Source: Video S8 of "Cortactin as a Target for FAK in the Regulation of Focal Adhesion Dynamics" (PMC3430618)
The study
The authors use mouse embryo fibroblasts that lack focal adhesion kinase (FAK) and have been given back GFP-tagged FAK, normal or mutated. They film focal adhesions, the sites where a cell attaches to the matrix, and test what FAK and the actin-binding protein cortactin do in adhesion dynamics and cell movement.

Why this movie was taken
It is one of a set comparing cells that express different forms of cortactin. Here the cells carry normal (wild-type) GFP-FAK (green, marks focal adhesions) and were transfected with RFP-cortactin 3YF (red), in which three tyrosines (Y421, Y466 and Y482, human numbering) are replaced by phenylalanine and cannot be phosphorylated. Cells were plated sparsely on fibronectin-coated glass, serum starved, then given growth medium with 50 ng/ml EGF. Spinning disc confocal, 60X objective, single two-colour view, one image every 2 min for about 1 h. No clock or scale bar is visible in the frames supplied.

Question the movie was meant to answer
In cells with this cortactin mutant, where are the green and red signals relative to each other, how long do individual green adhesions last, and how does the cell move?

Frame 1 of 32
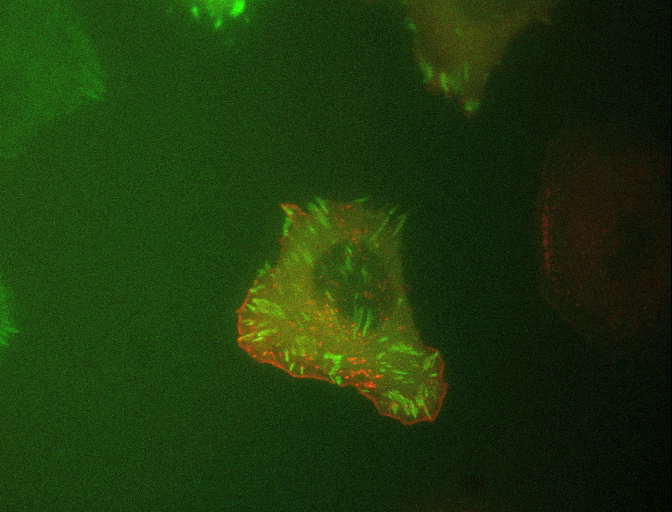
This fibroblast grips fibronectin through integrins, whose cytoplasmic tails build focal adhesions containing FAK, while Arp2/3-branched actin, stabilised by cortactin, pushes the membrane forward. To crawl, it must form adhesions behind the advancing edge and dismantle older ones. In other work, FAK and Src-family kinase signalling promotes that turnover, and cortactin is a tyrosine-phosphorylated target. The 3YF mutant asks whether adhesion turnover and movement need those three tyrosines.

The central cell is already spread and looks polarised. Cortactin 3YF forms a thin, nearly continuous rim along the broad, two-lobed margin, so the mutant can still reach the cell edge, probably in lamellipodial actin. FAK marks many elongated adhesions, mostly just inside that rim and pointing roughly toward it, as expected where actin bundles pull on them. Others lie beneath the nucleus and along the narrower opposite end, which has little cortactin rim except at one corner and may be the rear. Cortactin also forms puncta around the nucleus and a dense cluster behind the notch between the lobes, possibly endocytic or other actin-rich structures. The two proteins mostly occupy separate structures, despite a shared diffuse cytoplasmic pool. One frame cannot reveal adhesion lifetime or the direction of movement.

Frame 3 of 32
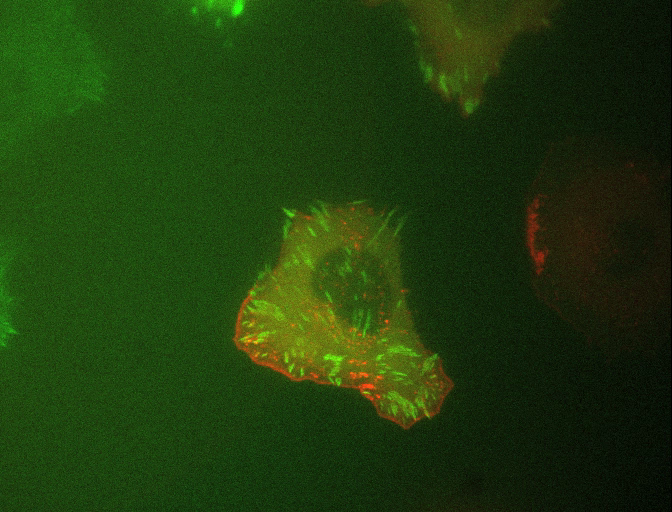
The fibroblast is reshaping its edge faster than it remodels its adhesions. Over about 4 minutes, the smaller lobe pushes out into two blunt points while its shoulder nearest the cell body flattens. Cortactin 3YF still lines the advancing membrane, as expected if branched actin is pushing there, so these tyrosines are not needed for the protein to reach a protruding edge. A few small FAK spots now lie between the older adhesions and the extended rim, possibly nascent adhesions.

Most larger adhesions, including those under the nucleus, can be matched throughout and so last longer than 4 minutes; the interval is too short to call turnover slow. At the narrow end, the corner loses most of its cortactin while its FAK adhesions remain, so the two proteins turn over separately there. This modestly supports that end being the rear, although the whole cell has barely moved.

The neighbouring cell builds a broad, ragged cortactin band as its edge advances, probably a ruffling lamellipodium.

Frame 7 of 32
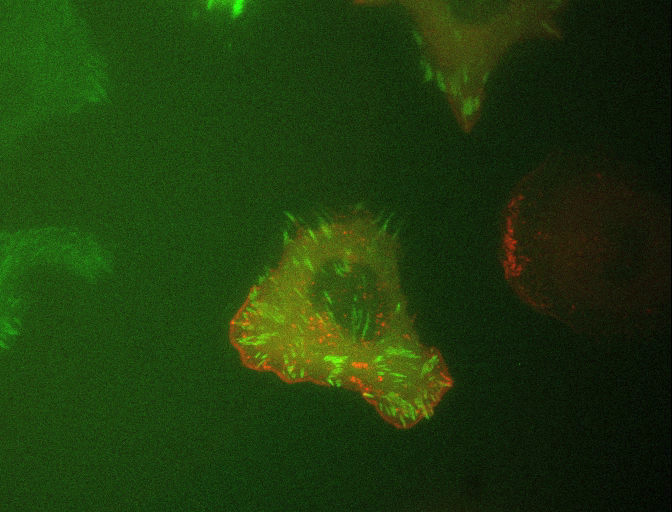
The fibroblast begins to pull in its rear while its front mostly fluctuates. Over about 8 minutes the narrow end's margin retreats by about a seventh of a nuclear width, and the nucleus shifts a similar distance toward the lobes. One adhesion at that margin fades, while corner adhesions edge inward and remain as thin spikes at or just beyond the retreating membrane. This end is therefore behaving as a rear, probably because actomyosin pulls on it as its adhesions weaken.

The larger lobe creeps outward with a scalloped cortactin 3YF rim. The smaller lobe makes no net advance: one point rounds off, and part of its edge settles back to the FAK adhesions, suggesting protrusion is balanced there by contraction or retrograde actin flow.

Many adhesions in the smaller lobe and under the nucleus persist, setting a lifetime above roughly 12 minutes for these. Cortactin puncta beside the nucleus become larger and rounder, possibly endosomes, though focus could contribute.

The neighbour with the broad cortactin band advances quickly toward this cell. Another neighbour extends its tip past an adhesion that stays fixed, consistent with protrusion from a stable anchor.

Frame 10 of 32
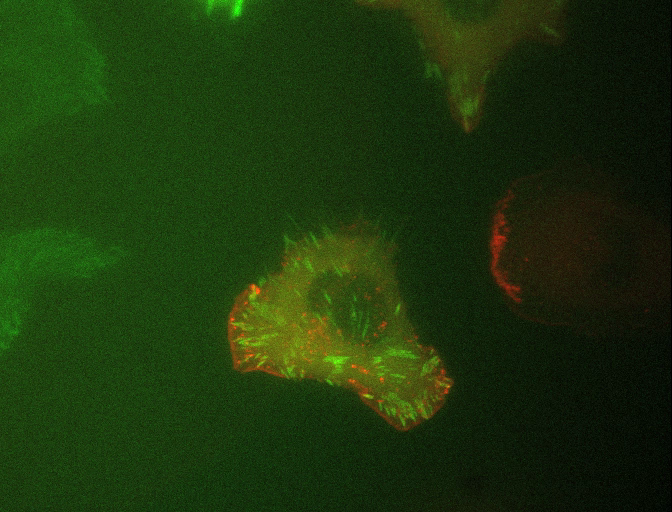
The fibroblast's rear lets go while its front cycles between pushing and stalling. Over about 6 minutes the narrow end retreats by roughly a fifth of a nuclear width, its fastest so far, and the nucleus follows by about half as much. FAK spikes there thin, and several fade almost completely. A slight focus change dims adhesions in the neighbour above too, but it cannot move the margin, so part of this loss is probably rear disassembly.

In the smaller lobe, the membrane fills in between the two points behind a broad cortactin 3YF rim. Along its outer side, that rim then breaks into clumps among the FAK adhesions with little net advance, probably as branched actin ruffles or collapses. The larger lobe trades its scallops for a straighter margin and an extended corner, while a bright cortactin patch gathers at its shoulder next to FAK adhesions; proximity alone does not show binding.

Stationary adhesions in the smaller lobe and beside and beneath the nucleus raise their minimum lifetime to about 18 minutes, in contrast to those lost at the rear.

The neighbour with the broad cortactin band keeps advancing, so 3YF, if that is what it expresses, does not prevent sustained protrusion.

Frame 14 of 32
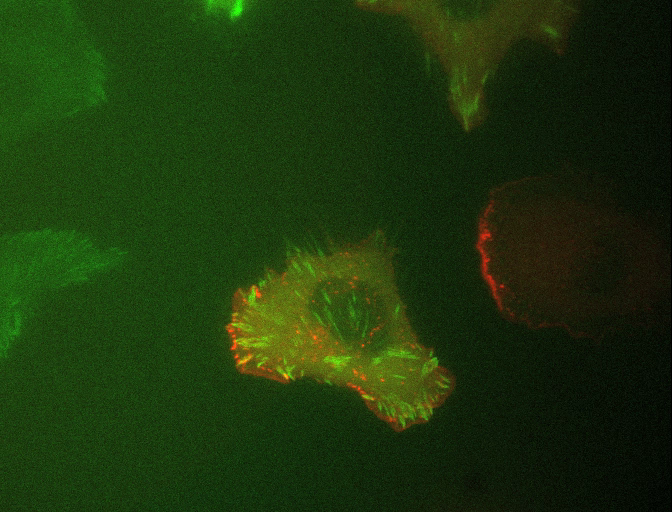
The fibroblast contracts from behind while its lobes keep switching between protrusion and stalling. The narrow end retreats by another sixth of a nuclear width in 8 minutes, and since the start the cell has lost about an eighth of its spread area. The spikes that look distinct along this end now line the retreated margin, well inside the original adhesion sites, which are empty; the rear has been drawn in, probably by actomyosin pulling against the front adhesions.

In the smaller lobe, the clumped outer rim gives way within minutes to a thin cortactin 3YF sheet, which falls back toward the adhesions and then bulges out again. The larger lobe's smooth outer rim becomes scalloped, pushes out briefly, then collapses into cortactin clumps between and against the outer tips of FAK adhesions, probably as retracting actin piles up at anchored sites.

The nucleus moves on over FAK streaks that stay fixed, which then stand out against the thinner cytoplasm beneath it; the best traced, at its flank, has lasted about 26 minutes. A bundle beneath its leading side thins over the same period, so adhesions under one nucleus do not share one lifetime.

The neighbour keeps advancing as its ragged cortactin band narrows into a more continuous rim.

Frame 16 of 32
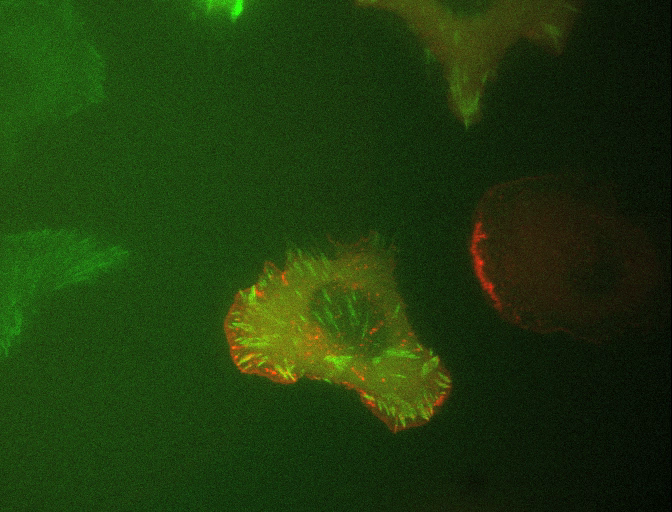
The fibroblast's two lobes again protrude and stall out of step while its rear pauses. In the larger lobe, the collapsed, clumped edge re-spreads over about 4 minutes into a smooth bulge with a thin cortactin 3YF rim just beyond the FAK adhesions, probably through renewed Arp2/3-driven assembly, so the collapse was reversible. A pointed extension also grows from its shoulder, with a short cortactin streak at its base. The smaller lobe first pushes a sheet sideways past its adhesions, then pulls it back within about 2 minutes. Cortactin thickens into a patch where that edge settles, again suggesting that retracting or ruffling actin piles up near anchored sites.

The narrow end holds its new position, with a row of FAK spikes along its retreated margin, and the nucleus hardly shifts, as expected if the rear's withdrawal sets how far the nucleus moves. The traced FAK streak at the nuclear flank stays fixed, extending its minimum lifetime to about 30 minutes.

The cortactin-rimmed neighbour continues forward, and its rounded trailing side is now within view, so the whole cell is moving and not just its front.

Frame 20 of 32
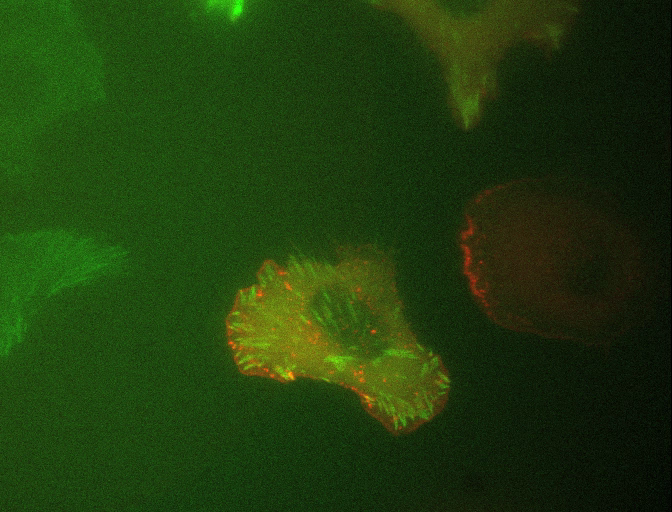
The fibroblast now stabilises part of its edge while its rear withdraws only slowly. The pointed extension at the larger lobe's shoulder broadens into a blunt flap, and the FAK streak within it becomes clearer, as expected if an adhesion is strengthening and helping hold that protrusion against retraction. Elsewhere in this lobe, the outer bulge settles back slightly and cortactin 3YF gathers along the edge facing the notch, ending as a small spot overlapping FAK tips at the inner corner. In the smaller lobe, the cortactin patch disperses within about 2 minutes and a smooth, thin-rimmed sheet forms beyond the adhesions, so such patches are transient and can give way to renewed spreading.

The FAK streaks at the nuclear flank remain traceable, raising their minimum lifetime to about 38 minutes, while the separate bundle beneath the nucleus has almost gone. Fine detail softens in the last frame although the diffuse signal is unchanged, so focus, not bleaching, may add to the faintness of some adhesions.

The neighbour still advances, but its cortactin band breaks into a thinner, wavy rim with puncta behind it, probably reflecting actin reorganisation during protrusion.

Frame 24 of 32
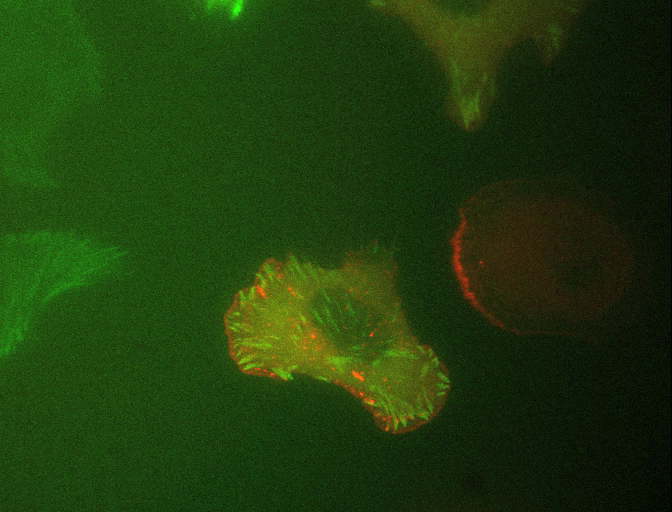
The fibroblast resumes pulling in its rear while it redistributes branched actin along its front. The faint margin of the narrow end withdraws again, by up to about a seventh of a nuclear width over 8 minutes, and the nucleus edges further toward the lobes.

At the inner corner of the larger lobe, cortactin 3YF clears within about 2 minutes but the FAK adhesion tips remain, so their overlap was brief and the adhesion does not need sustained cortactin enrichment. At this lobe's shoulder, cortactin instead builds into a bright streak beside FAK adhesions. In the smaller lobe, cortactin first gathers at the inner corner, then the margin fills out into a rounded bulge, probably by renewed Arp2/3-driven assembly.

The FAK streaks at the nuclear flank can still be matched, raising their minimum lifetime to about 46 minutes. The broader FAK patches between nucleus and smaller lobe fade while many edge adhesions stay distinct, possibly local disassembly, though focus could differ there.

The neighbour keeps advancing and its wavy cortactin rim becomes a smooth, continuous band, so that break-up was reversible. Its faint FAK signal leaves its adhesions unreadable.

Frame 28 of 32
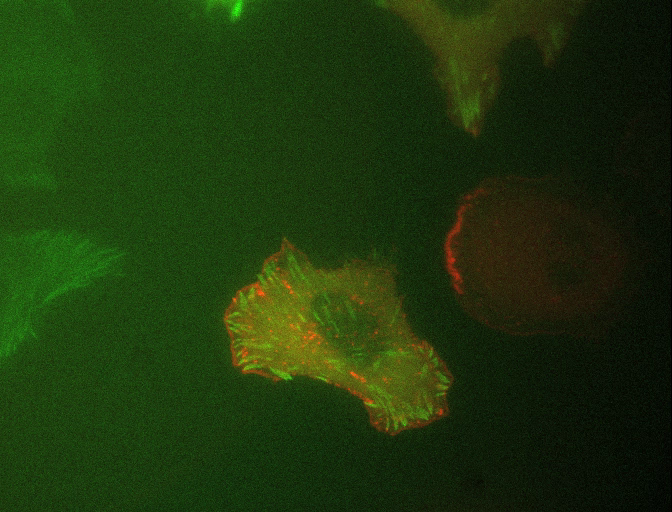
The fibroblast extends a new point from adhesions left at its retreated rear corner. At the larger lobe's shoulder, the membrane first spreads from the blunt flap across to the neighbouring FAK spikes, which had lined the retreated corner of the narrow end; within about 4 minutes a point grows out along those spikes and keeps lengthening, gaining a thin cortactin 3YF rim. This fits actin assembly pushing membrane out from adhesions that resist the recoil, and it shows that part of a withdrawn margin can protrude again. The rest of the narrow end barely moves.

At this lobe's inner corner, cortactin returns over the FAK tips for a few minutes and clears again while the adhesion stays, supporting the earlier view that such overlap is transient. The smaller lobe keeps its rounded front, then within about 2 minutes turns angular as the margin draws in between two corners, one with a cortactin spot, probably local retraction between anchored sites.

Some FAK streaks at the nuclear flank remain traceable, raising their minimum lifetime to about 54 minutes, although they look weaker at the end.

The neighbour loses cortactin from one flank but still creeps forward behind a shorter band, probably confining branched actin to a narrower front.

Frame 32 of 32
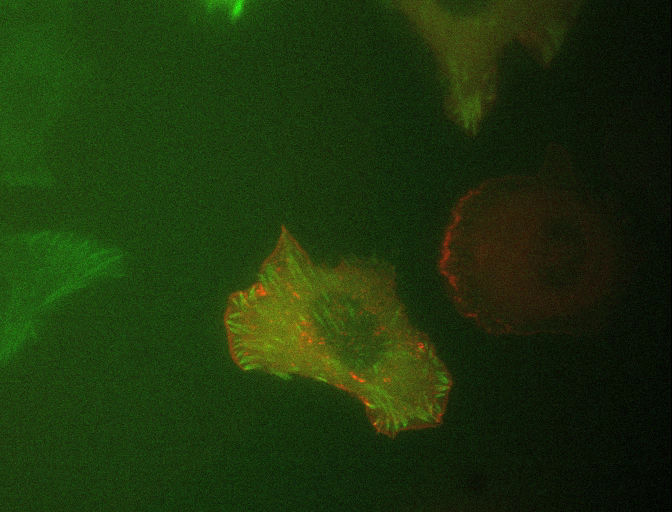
The fibroblast ends the hour more compact, its rear drawn in and a new point reaching back beside it. The narrow end now holds still, about four fifths of a nuclear width from where it began, and the nucleus lies about half a nuclear width closer to the lobes, so this end did act as the rear although the lobes advanced little. The shoulder point lengthens over about 8 minutes, blunting briefly before sharpening, and FAK streaks at its base extend toward the tip, probably as adhesions grow along tensed actin bundles. In the smaller lobe, the margin fills out, then draws in again between two corners. Near its outer flank, cortactin 3YF gathers into spots, one becoming ring-like, possibly actin around a macropinosome.

A few FAK streaks at the nuclear flank remain traceable, though faint, so they last at least about 62 minutes. Cortactin stays mainly in the outer rim and in puncta, meeting FAK only locally.

The neighbour has slowed to a creep; cortactin returns along its flank, so its narrower front was temporary. 3YF therefore permits protrusion and rear retraction, but this movie alone cannot show whether it slows adhesion turnover or movement.

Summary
The fibroblast grips fibronectin through FAK-containing adhesions while actin assembly, marked by cortactin 3YF, probably pushes its margin outward. Its largest movement is at the rear. The narrow end withdrew by about four fifths of a nuclear width, fastest between about 8 and 26 minutes; most of its original adhesion sites were empty by about 22 minutes. The nucleus followed by about half its width. By 26 minutes the cell had lost about an eighth of its spread area, probably as actomyosin pulled against the front adhesions.

The two lobes meanwhile protruded, stalled and re-spread out of step with little net advance; the larger lobe's rim collapsed into clumps by 26 minutes and recovered by 30. From 30 minutes its shoulder formed a flap. After about 48 minutes a point grew beside it, along FAK spikes left at the retreated rear corner, and became a long spike by 62 minutes. A neighbour with a cortactin-rich front and barely detectable FAK moved its whole body forward, quickly at first and then several times more slowly.

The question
Localisation is clear: cortactin 3YF occupies the outer rim and internal puncta, FAK elongated adhesions mostly inside the rim. About a fifth to a quarter of FAK-rich area is also cortactin-rich, little more than the sixth or so expected by chance, and the clearest overlaps at adhesion tips are transient (frames 20–28).

Lifetime varies by place. Most rear adhesions go within about 22 minutes, a bundle beneath the nucleus within about 40, and patches between nucleus and smaller lobe hold for at least 30 before fading. A fixed streak at the nuclear flank remains traceable for all 62 minutes. Followed from early frames, about 50–70% of adhesions persisted for 20 minutes, against 40–60% in the paper's wild-type-cortactin cell (Video S6), 10–20% with 3YE (Video S7) and 15–30% with GFP-FAK alone (Video S1).

Movement is rear retraction with little frontal advance. The nucleus shifted by about half its width here, about one width in the wild-type-cortactin cell and nearly two with 3YE. The 3YF cell thus has adhesion persistence like the wild-type-cortactin cell and moves least. That order fits other work in which a non-phosphorylatable cortactin inhibited migration and a phosphomimetic enhanced it (PMC3245448), but with one cell per condition, and focus and cell shape differing, it is not proof.

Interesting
1. The neighbour with barely detectable FAK keeps one front and travels, whereas the FAK-rich cell has competing lobes. Strong adhesion, or FAK level, might limit travel. Confidence is low: this is two cells, low signal may be focus, and the neighbour slows. Test by tracking many cells against GFP-FAK level and adhesion area.

2. The new point grows from adhesions that lined the retreating rear corner, and FAK streaks there and at the nuclear flank lie nearly parallel from about frame 20. They may share a stress-fibre system that reorients the cell. The alignment is clear, though it arises partly because a differently angled bundle faded; its cause is uncertain. Test with live actin and myosin markers, traction microscopy and mild myosin inhibition.

3. Cortactin puncta become rounder by frame 7, and ring-like structures appear by frame 32. They could be actin-coated endosomes or macropinosomes, perhaps driven by EGF. Confidence is low to moderate, since small ruffles could look similar. Test with fluorescent dextran uptake, endosome markers, and comparison with and without EGF and with wild-type cortactin.

